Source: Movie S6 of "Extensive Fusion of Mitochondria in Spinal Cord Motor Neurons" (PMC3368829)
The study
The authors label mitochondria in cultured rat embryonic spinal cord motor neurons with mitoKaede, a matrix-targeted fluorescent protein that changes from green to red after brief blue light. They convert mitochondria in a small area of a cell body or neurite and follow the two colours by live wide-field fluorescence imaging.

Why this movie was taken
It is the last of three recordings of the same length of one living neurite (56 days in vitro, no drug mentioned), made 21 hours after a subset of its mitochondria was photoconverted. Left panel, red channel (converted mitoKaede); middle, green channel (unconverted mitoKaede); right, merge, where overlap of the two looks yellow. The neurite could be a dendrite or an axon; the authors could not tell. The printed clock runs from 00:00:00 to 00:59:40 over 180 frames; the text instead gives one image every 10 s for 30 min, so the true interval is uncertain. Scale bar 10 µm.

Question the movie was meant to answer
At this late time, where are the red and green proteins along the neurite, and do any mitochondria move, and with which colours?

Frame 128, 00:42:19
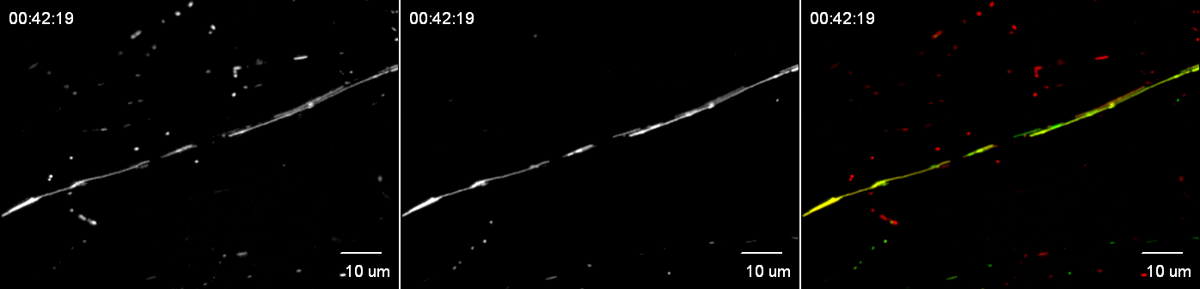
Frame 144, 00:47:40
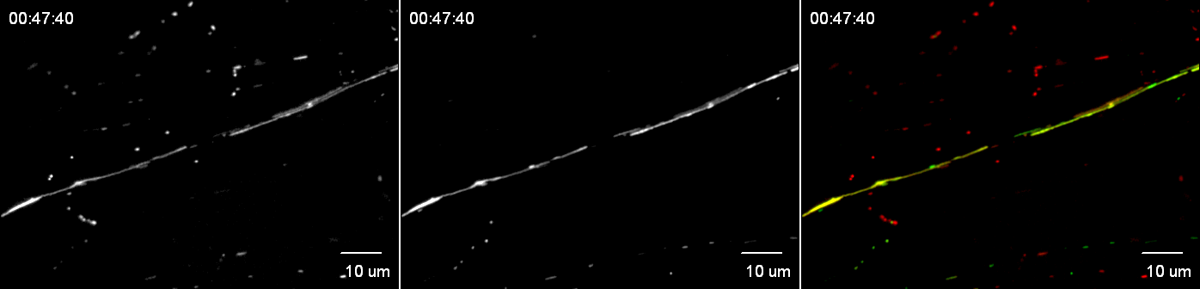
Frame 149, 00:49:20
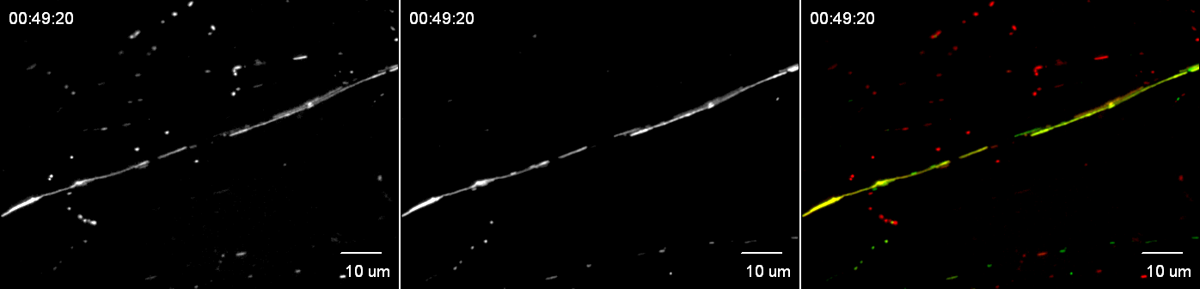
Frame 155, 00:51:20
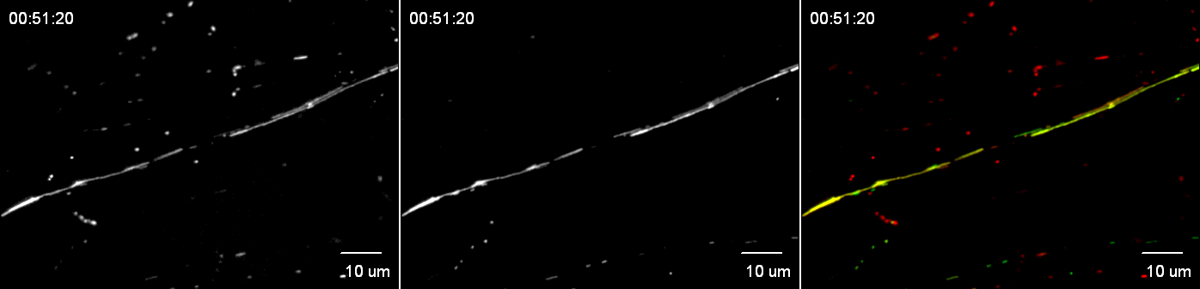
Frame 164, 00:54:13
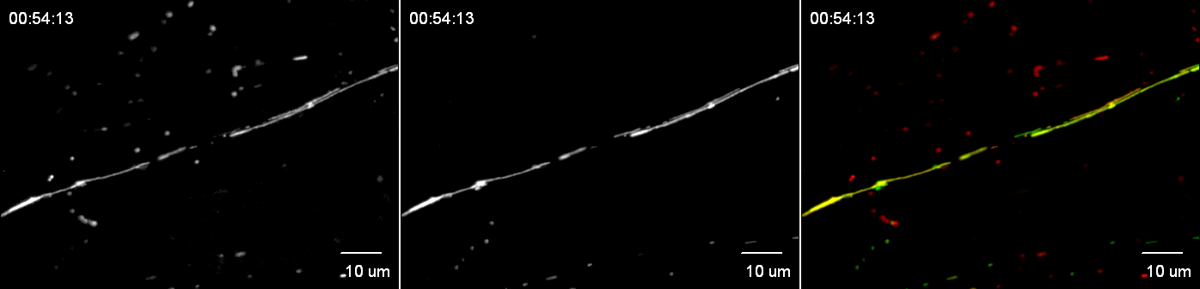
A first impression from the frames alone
A travelling and a parked mitochondrion converge in composition and then part. Seen: up to frame 139 the visitor stands out as unconverted-rich against an organelle richer in converted protein. By frames 144-149 both look similarly mixed and a clear space lies between them. The notes measured the converted-to-unconverted ratio falling from about 1.2 to 0.97 in the organelle and rising from about 0.4 to about 0.8 in the visitor, mostly within 40 s of printed time. Known: matrix-targeted protein should pass between mitochondria only when both membranes fuse, and brief fusion followed by fission is described in other cells. Inference: this is one directly caught exchange 21 h after conversion, and it makes fusion a real contributor to the overlap. A swap of identity with the second, unconverted visitor during overlap is the main alternative.

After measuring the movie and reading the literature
Moving mitochondrion mixes with parked one, then leaves
Once in one film of one living nerve-cell branch, a small travelling mitochondrion merged by eye with a parked one, their red and green protein mixes became more alike within a minute or two, and a body of about the same size then left, which is best explained by brief fusion followed by division.

What fails first: the displayed signal of the merged body is not conserved. Over x 148-200 it falls by about a fifth between frames 139 and 145, more than the leaving green body accounts for, and the separated pieces later sum to more again. Part of this is a general brightening at frame 149. The authors also applied no-neighbours deconvolution to single neurite images. Membrane fusion itself is untested here. What follows is one event in one neurite.

Twenty-one hours after conversion, a long parked mitochondrion lies beside a gap crossed by small shuttling ones. The parked body, rich in converted red protein, holds a red/green ratio near 1.2 until frame 123. After the encounter it is 1.00 and stays there, along its whole length. The green-rich shuttler is 0.45-0.48 on the left bundle before and 0.71-0.76 after, with ranges that do not overlap (0.31-0.55 against 0.63-0.85). My first estimate for the later value, 0.86, was inflated by baseline drift. So the two become closer, not identical.

Between frames 139 and 141 the visitor's spot reddens; by 144-145 it is gone and the body is longer and more uniform. The body is 37-40 pixels long at 143-148 and 31-32 again from 149, when a body leaves to the left. No mixed body is seen slipping away on either side in between.

The movie gives its own controls. In 3 of 3 earlier visits, two on the left bundle and one on this organelle, overlap left no lasting change. Overlap alone is therefore a poor explanation.

Identity is the weak point. The nearly pure green second visitor is seen leaving at 141-142 and cannot be the mixed body that departs. But another mixed mover joined near frame 123 and one left at 131-133 with a ratio near 0.6. The partner at 132-139 may thus not be the earlier shuttler, and an unseen swap is not excluded. A red-only piece shed at frame 144 also inflated earlier whole-body ratios; the corrected change is about 1.12 to 1.00.

Brief fusion then fission remains the best reading (inferred, about 75%), lasting about 80-160 s.

None of the five other movies shows the full cycle; S3 merges without separating. The paper reports fusion and 'potentially fission' but not this event; Figure 4 plots the traffic unmarked. In fly motor axons, 17 of 23 bleach recoveries of parked mitochondria were combined fusion and fission with a mover. This is one more example of a known behaviour, in a rat neurite and in two colours.

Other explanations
1) Swap with the second, unconverted visitor: about 3%. It has R/G 0-0.2 and leaves left at 141-142, parking near x 117; too green to be the 0.71 body, and a swap cannot change the organelle.
2) Swap with another mixed mover: about 12%. One of roughly R +1300, G +2300 joined near frame 123 and one of about 0.6 left at 131-133, so who sat on the organelle at 132-139 is uncertain; that body was about 0.5 there (0.36-0.59). The 0.6 mover is close to the corrected 0.71, which weakens the colour argument. The signal shortfall at 144-148 could mean a body left unseen between frames and another came; no such exit is visible, and it would not explain the organelle's own lasting change.
3) Side-by-side overlap alone: about 3%. Explains 125-139, not the change after separation.
4) Focus, brightness, bleaching or deconvolution: about 5%. Brightness does jump at 149, but the organelle had reached 0.955 by 144-147, and the two bodies shift in opposite directions.
5) Nanotunnel or narrow-pore exchange: about 2%, not separable here.

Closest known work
Nearest opened: PMC4705540, axons of Drosophila larval motor neurons. Stationary mitochondria undergo fusion, fission or 'combined fusion and fission' with moving ones; 17 of 23 bleach recoveries were combined, likened to kiss-and-run; none after dOpa1 knockdown. Same: a mover shares matrix protein with a parked organelle and leaves. Differs: insect, one colour, bleach recovery. Left as new: one two-colour example in a cultured rat neurite, with both partners measured.
PMC3359327 (opened): fusion followed by fission counted in HeLa and MEF cells.
PMC8216566 (opened): model in which passing mitochondria refresh parked ones by transient fusion.
PMC4798454 (opened): abstract; one in 14 contacts fuses in cultured cortical neurons, and fission typically follows.
PMC2771091 (Liu 2009, kiss-and-run) and PMC2686401 (Berman 2009): could not be opened; known only through the papers above.
PMC3368829: the source, opened.

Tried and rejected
Single-baseline visitor ratios after the event (0.86-1.00) were rejected as inflated by left-bundle drift and replaced by near-in-time baselines. Frame 180 (0.86 after subtracting the remnant) is kept only as a rough value. Local linear-baseline fits were noisy. A strict conservation test went against clean transfer. The idea that the organelle's change is only the shed red-only piece was rejected, since the far left part changed too. Ratio steps in the 5 h movie drift gradually and cannot be tied to a pair.

